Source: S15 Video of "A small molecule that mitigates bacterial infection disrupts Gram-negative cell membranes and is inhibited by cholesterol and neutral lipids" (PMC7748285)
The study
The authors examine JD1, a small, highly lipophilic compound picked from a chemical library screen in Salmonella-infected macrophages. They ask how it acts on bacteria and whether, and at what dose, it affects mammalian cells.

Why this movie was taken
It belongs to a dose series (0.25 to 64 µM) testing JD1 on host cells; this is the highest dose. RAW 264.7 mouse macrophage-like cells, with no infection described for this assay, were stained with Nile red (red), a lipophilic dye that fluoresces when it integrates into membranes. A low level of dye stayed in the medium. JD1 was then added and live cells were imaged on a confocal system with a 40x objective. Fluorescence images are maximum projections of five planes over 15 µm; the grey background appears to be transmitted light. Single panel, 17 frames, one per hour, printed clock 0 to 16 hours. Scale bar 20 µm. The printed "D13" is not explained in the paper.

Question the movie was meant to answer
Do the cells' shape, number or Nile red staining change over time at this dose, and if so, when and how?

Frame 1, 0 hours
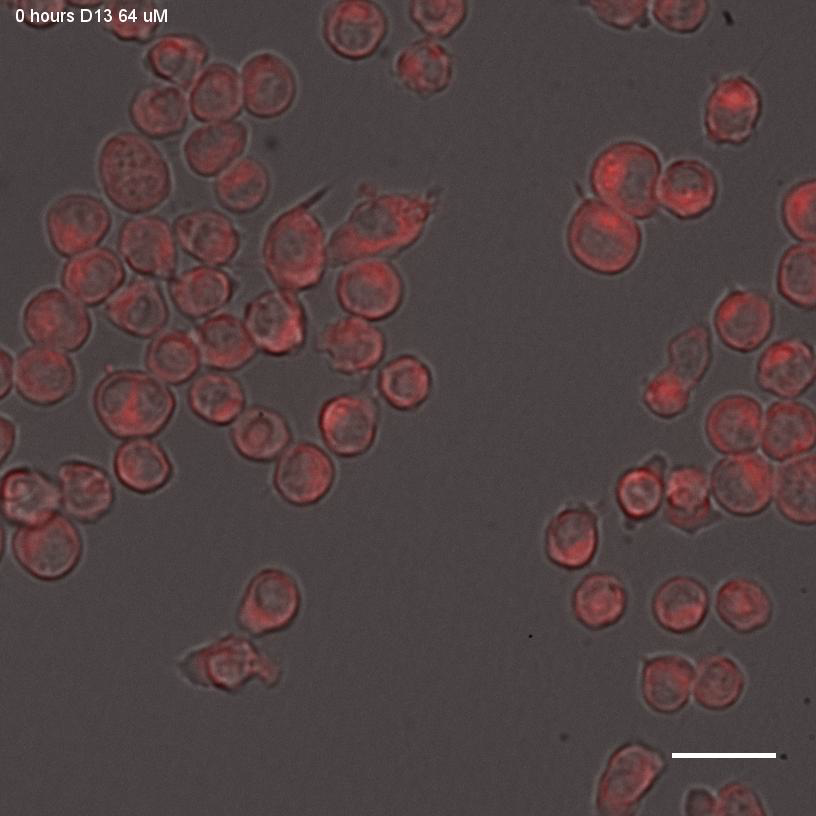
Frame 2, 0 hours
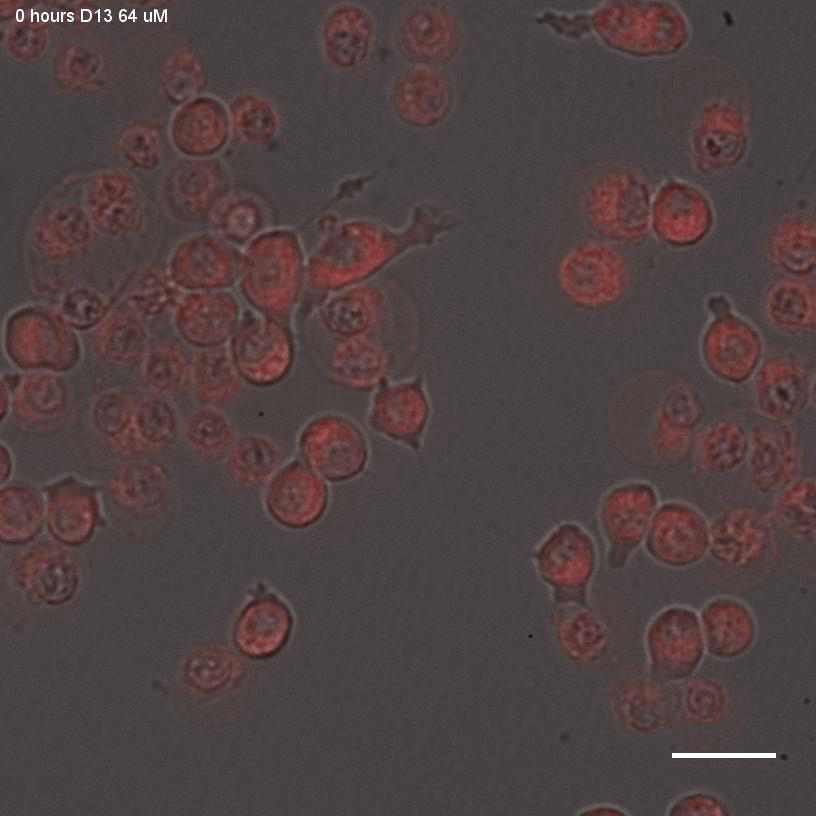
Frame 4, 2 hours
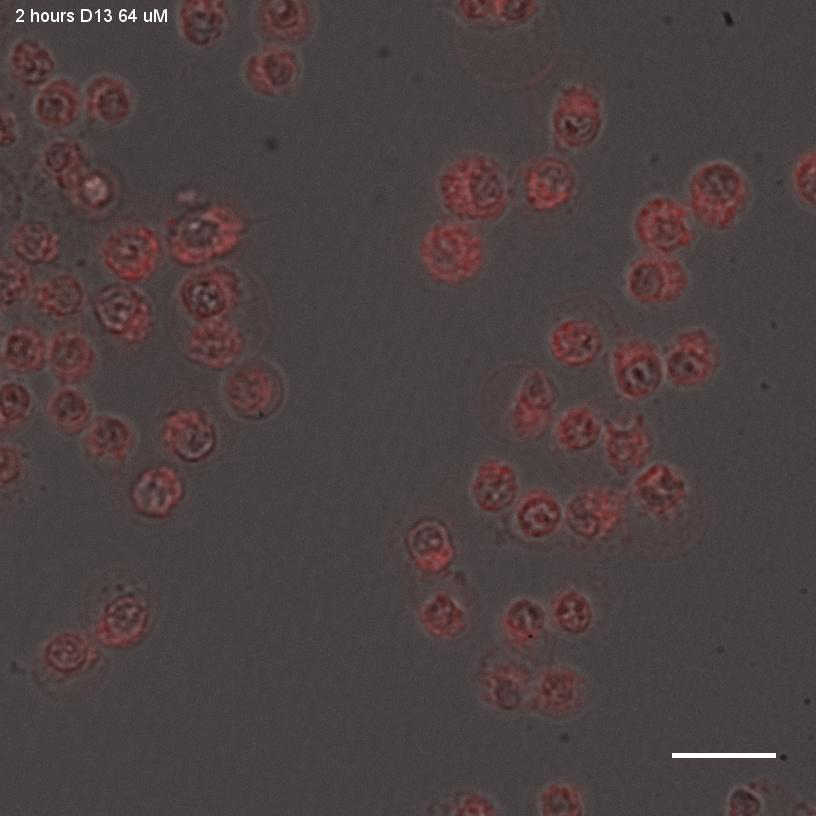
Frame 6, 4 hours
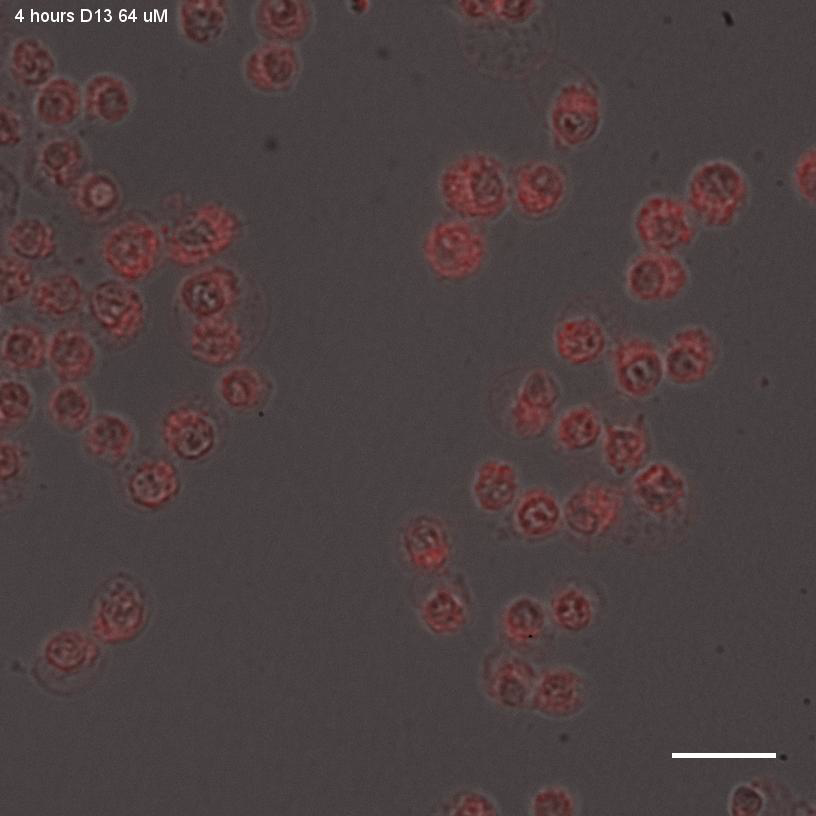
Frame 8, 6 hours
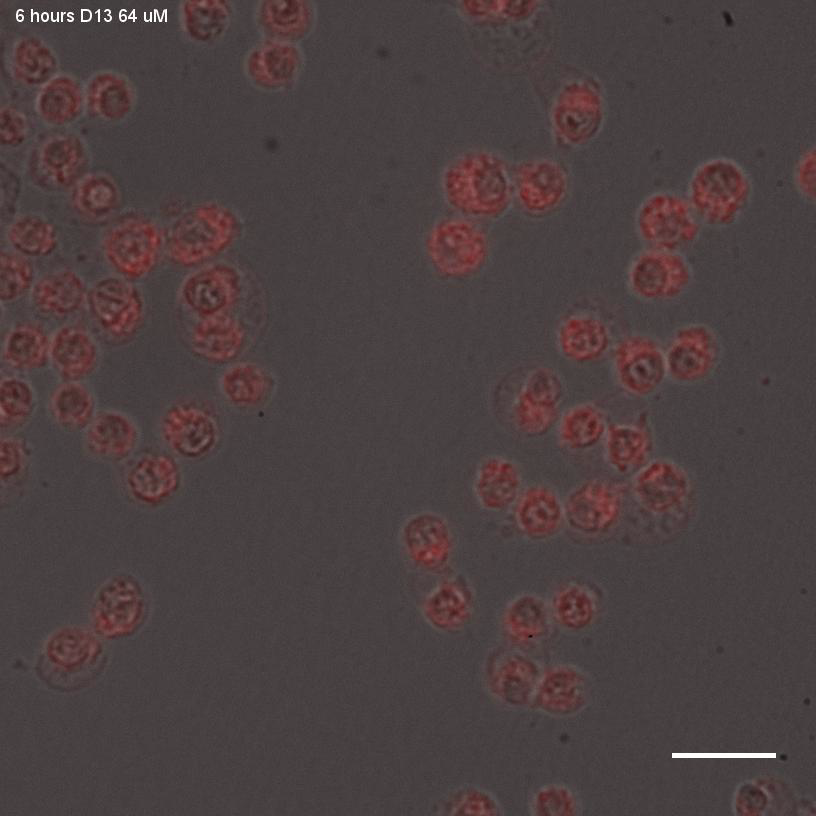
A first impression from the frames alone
First-wave failure looks spatially patterned: some touching cells share a fate, and the left cluster's interior fails before its free edge. In frame 2 two touching cells of the upper trio have failed while the third is intact. Of the lower right pairs, one has failed together and another is intact together. In the left cluster most interior bodies are granular, while several cells at the right margin, including the polarised one, stay refractile. The lower left pair is discordant, so the rule is not absolute. Inference: sister cells may share cycle stage or lipid composition, failing cells may sensitise neighbours, or adherent edge cells may resist longer. The earlier notes report uneven timing but do not test its geometry. The sample is small.

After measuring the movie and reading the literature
Which cells die first shows no clear pattern
When a high dose of a membrane-damaging compound kills mouse macrophages, 40 of 65 scored cells had collapsed by the second hourly image, and in this one field neither lying at a clump's edge nor touching a collapsed cell reliably told which cells went first.

At 64 uM JD1 macrophages lose their smooth refractile outline and become shrunken granular bodies, often beside a faint ghost membrane. It happens unevenly: 40 of 65 scored cells had failed in frame 2 and all cells visible in frame 4 look failed. The first reader saw a geometry in this: touching cells share fate, and the left cluster fails from inside.

The named examples are real. Two of the upper trio failed beside an intact third; one lower right pair failed together, another survived together; the lower left pair split. To ask whether such cases exceed chance, I took positions from frame 1 and shuffled the fates.

Touching cells agreed in 34 of 54 contacts, 28.0+/-3.7 expected (p=0.072). Allowing for five contact definitions, p is 0.145, and without border cells 0.20. A classifier reading only the core of each cell agrees with my scores in 60 of 65 cells, yet its calls give 28 of 54, exactly chance. The excess thus rests on a few cells. It also runs the other way: calling two intact-looking cells failed brings p to 0.009. Strong coupling would have been seen (power 0.99 at concordance 0.82); weak coupling could be missed (0.67 at 0.68).

The edge claim fails. In the left cluster 16 of 24 free-edge and 4 of 7 interior cells had failed (p=0.68). Survivors do gather on the right margin, 2 of 7 failed against 14 of 17 at the other free edges (p=0.021), but this boundary was chosen after looking and marks a side rather than an edge. Contact number and area do not predict failure.

At 32 uM touching cells again lean alike, with p from 0.03 to 0.27 by cut-off. Clumped cells there survive longer by one set of positions and not by the other, so interior-first is not repeated. Lower doses opened show no early wave in the frames viewed.

The most economical account is uneven failure with no detectable spatial rule in this field. Cell autonomy is inferred. Sister likeness, cycle stage, lipid content and sensitisation were not testable: no lineages, hourly images, one field per dose, one unblinded scorer. The paper shows dose-dependent death, Fig 7A, without geometry. Correlated sister death under vincristine and contact-dependent spread of ferroptosis are published, so a confirmed weak effect would still be a case of a known kind.

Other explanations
1. Weak sister likeness (about 12%): would give a modest pair excess without edge bias. Isolated doublets: two FF away from the border or partly on it, one FF and one II on the border, two discordant. Relatedness unknown.
2. Dying cells sensitise neighbours (about 4%): all cells visible in frame 4 look failed, so only one informative step exists and no front can be followed.
3. Free-edge or spread cells resist (about 3%): against it 16/24 versus 4/7 and 14/17 failures at the other free edges. For it: the polarised cell is intact in frame 2, one cell.
4. A one-sided gradient across the left cluster (about 6%): p=0.021-0.067, post hoc, one cluster. Focus alone is unlikely since failed and intact cells touch in one frame.
Artefacts: the view shifts between frames 1-2, 2-3 and 3-4 (134 px at 3-4), so cells were matched by hand; the clock prints 0 hours twice, frame 2 being about one hour after frame 1.

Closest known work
PMC6303304 (opened), nearest for likeness: times-to-death of sister leukaemia cells under vincristine correlate, r=0.54. Differs: known lineages, slow cycle drug, suspension cells.
PMC11947162 (opened), nearest for sensitisation: ferroptosis spreads through touching membranes. Differs: different death cause, spread shown experimentally.
PMC11639682 (opened): ferroptotic trigger waves, spatial entropy of deaths; notes that ordinary bystander effects reach about 20 um or 2-3 cells.
PMC7748285 (source, opened): same movie, dose-dependent death without geometry.
PMC4461398 (listed in a check, not opened): fractional killing by cell-to-cell variability.
Left as new: nothing established; only an untested possibility of weak pair likeness under a lipophilic membrane disruptor.

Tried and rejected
Automatic watershed contacts and areas: rejected, merged crowded cells. Contact number, area and nearest distance as predictors of early failure: no signal. Edge definitions at four radii and three angular cut-offs: none below p=0.2. Strong neighbour coupling: would have been detected. Hand-score excess: not reproduced by classifier calls; one earlier run of that test stopped on an error. Interior-first or edge resistance at 32 uM: not stable.

